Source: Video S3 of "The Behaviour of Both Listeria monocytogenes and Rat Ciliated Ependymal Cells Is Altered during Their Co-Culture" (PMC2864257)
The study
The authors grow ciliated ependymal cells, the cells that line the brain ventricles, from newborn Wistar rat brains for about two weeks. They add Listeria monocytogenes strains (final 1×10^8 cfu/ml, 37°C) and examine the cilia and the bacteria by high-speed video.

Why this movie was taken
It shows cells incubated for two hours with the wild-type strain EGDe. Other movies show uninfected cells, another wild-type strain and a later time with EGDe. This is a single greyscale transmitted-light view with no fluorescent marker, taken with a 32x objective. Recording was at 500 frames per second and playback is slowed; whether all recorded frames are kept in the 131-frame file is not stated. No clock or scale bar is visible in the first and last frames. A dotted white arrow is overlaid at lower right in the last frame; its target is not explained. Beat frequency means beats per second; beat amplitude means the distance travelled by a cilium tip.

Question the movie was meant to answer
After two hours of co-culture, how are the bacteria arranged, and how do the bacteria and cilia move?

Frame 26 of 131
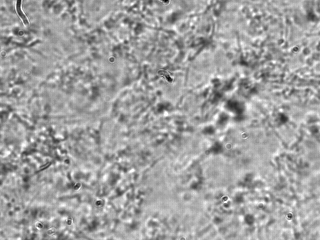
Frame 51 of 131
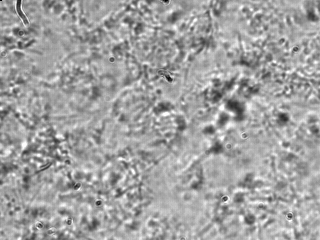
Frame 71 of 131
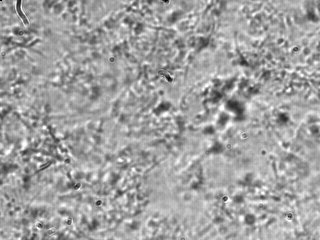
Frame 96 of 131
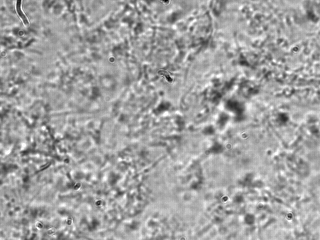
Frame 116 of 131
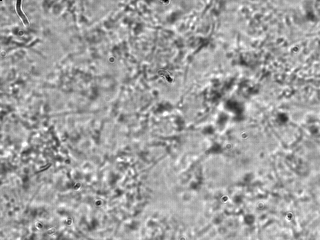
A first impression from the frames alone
Two separate sites lose their regular swing at about the same time. The kymograph through the body beneath the ring shows clean, repeated arcs up to about frame 51. The trace is then broken and irregular at about frames 56-69, and broader arcs that turn farther from the ring follow. The edge strand across the gap has its shallow swing over about frames 57-84, and the round body comes into focus at about frames 60-70. The notes treat the strand's change as local, but this overlap suggests a shared disturbance, such as a brief flow change, a passing out-of-focus particle or a mechanical jolt. The rooted shaft above the clumps keeps its rhythm, so a disturbance of the whole stage is less likely. A shared cause is inference, and the overlap could be chance.

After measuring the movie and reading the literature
Two local swing changes, no shared jolt
In a slow-motion film of brain cilia with bacteria, two sites seemed to falter together, but one keeps time while its dark body moves off the sampled line, the other briefly swings less next to a faster-beating patch, and no disturbance across the field was found.

First, what is missing: the movie is too short to see the strand's proposed slow rhythm repeat, only one border strand was tracked, and no test here can show a mechanism.

The first reader saw two ciliated sites falter together and suspected one disturbance. One of the two does not lose its rhythm. At the ring, the vertical sampling line breaks up at frames 56-69, but a horizontal line through the same place shows every stroke, with strokes every 11-12 frames. Phase stays within 0.038 cycle, while an artificial 3-frame delay would give 0.112. The dark body follows a slightly different path on successive beats, so it cuts a one-pixel line differently. Its signal also weakens slowly over the movie.

The strand does change. Its swing falls from 6.6 to 3.2 px and recovers to 7.3, and one beat takes 14 frames instead of 11-12.

A field-wide disturbance is not seen. The image neither shifts nor defocuses. At most 10% of 279 patches are irregular at once, no more than in time-shifted data; an artificial field-wide delay raises a matching measure from 11% to 30%, and an amplitude loss to 57%. Two adjoining patches do dip modestly at about frames 53 and 65-71, so a weak local pulse is not excluded. Short irregularities occur in 3 of 3 other movies, including the uninfected one, so coincidence is unremarkable.

For the strand, a local cause is likelier than not. It lies between patches beating at about 42.5 and 49 Hz, and a freely fitted second tone lands on 49.0 Hz. Two tones predict unseen frames at least as well as one at three of four rows, often much better; the fourth row is poor. Simple overlap of two images fails to mimic the dip at two of three rows and mimics it at the third. A one-off dip, perhaps linked to the round body that sharpens at frame 70, fits better in poorly tracked rows. Across frequency borders, sum tones usually exceed their mirror (42 of 54 in this movie), but they are weak in S4.

The source paper's passages, all figures and tables give averages only. The nearest known result is the Volvox border with phase defects and double-peaked spectra. What remains is one possible ependymal instance.

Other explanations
1. Whole-stage jolt or defocus: no step, flat field medians. About 1%.
2. Shared flow pulse or passing particle at both sites: ring phase within 0.038 cycle against 0.112 for an injected delay; synchrony not above surrogates. For it: modest dips in two adjoining patches at about frames 53 and 65-71. A weak, very local pulse cannot be ruled out. About 12%.
3. One-off event at the strand, such as one slow beat or a bacterium swinging at the tip: fits comparably or better in weaker rows; the round body sharpens at frame 70, in the dip. About 30%.
4. Optical overlap only: fails at 2 of 3 rows, works at 1 of 3. About 10%.
5. Lamp flicker as the cause: 5-frame periodic and field-wide, regressed out. About 1%.
Rivals 3 and 4 concern the strand alone and are compatible with no shared cause.

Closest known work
Nearest: PMC4528573 (opened, passages). On Volvox, between groups locked at two frequencies, a transition region shows phase defects and a double-peaked spectrum. Same: two frequencies at a border with disturbed beating. Differs: alga, flow-derived signal, long recordings, a model. Left as new: only a possible single instance on a rat ependymal strand.
PMC9940908 (opened, passages): zebrafish nose and adult brain show frequency patches that limit synchrony. Differs: no tracked border strand in the passages read.
PMC4113993 (opened, passages): Volvox pairs drift or slip depending on spacing.
PMC3973360 (opened, passages): Chlamydomonas slips are attenuated but faster; this strand shows one slower beat.
PMC3555703 (opened, passages): rat ependymal high-speed measurement; nothing of this kind in the passages read.

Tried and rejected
Against the frequency-border reading: row 161 is poorly predicted; dip-plus-step fits better at rows 158, 162, 164; additive overlap reproduces row 157; combination tones also appear in patches chosen as single-frequency; sum tones are weak in S4 (2 of 60 above 5 times control); the border effect is almost absent in the control.
Dropped: 2D ring-body tracking after about frame 80, stuck on a fixed spot; strand track at y=165 late in the movie; round-body detection before frame 70, noise. The S3 border test gave 0.29 to 0.55-0.59 and 0.33 to 0.49 under two settings. A check returned nothing and was rerun.
Cannot be run: more slow cycles (movie too short), the same strand without bacteria, or a second independently tracked border strand within the calls available.

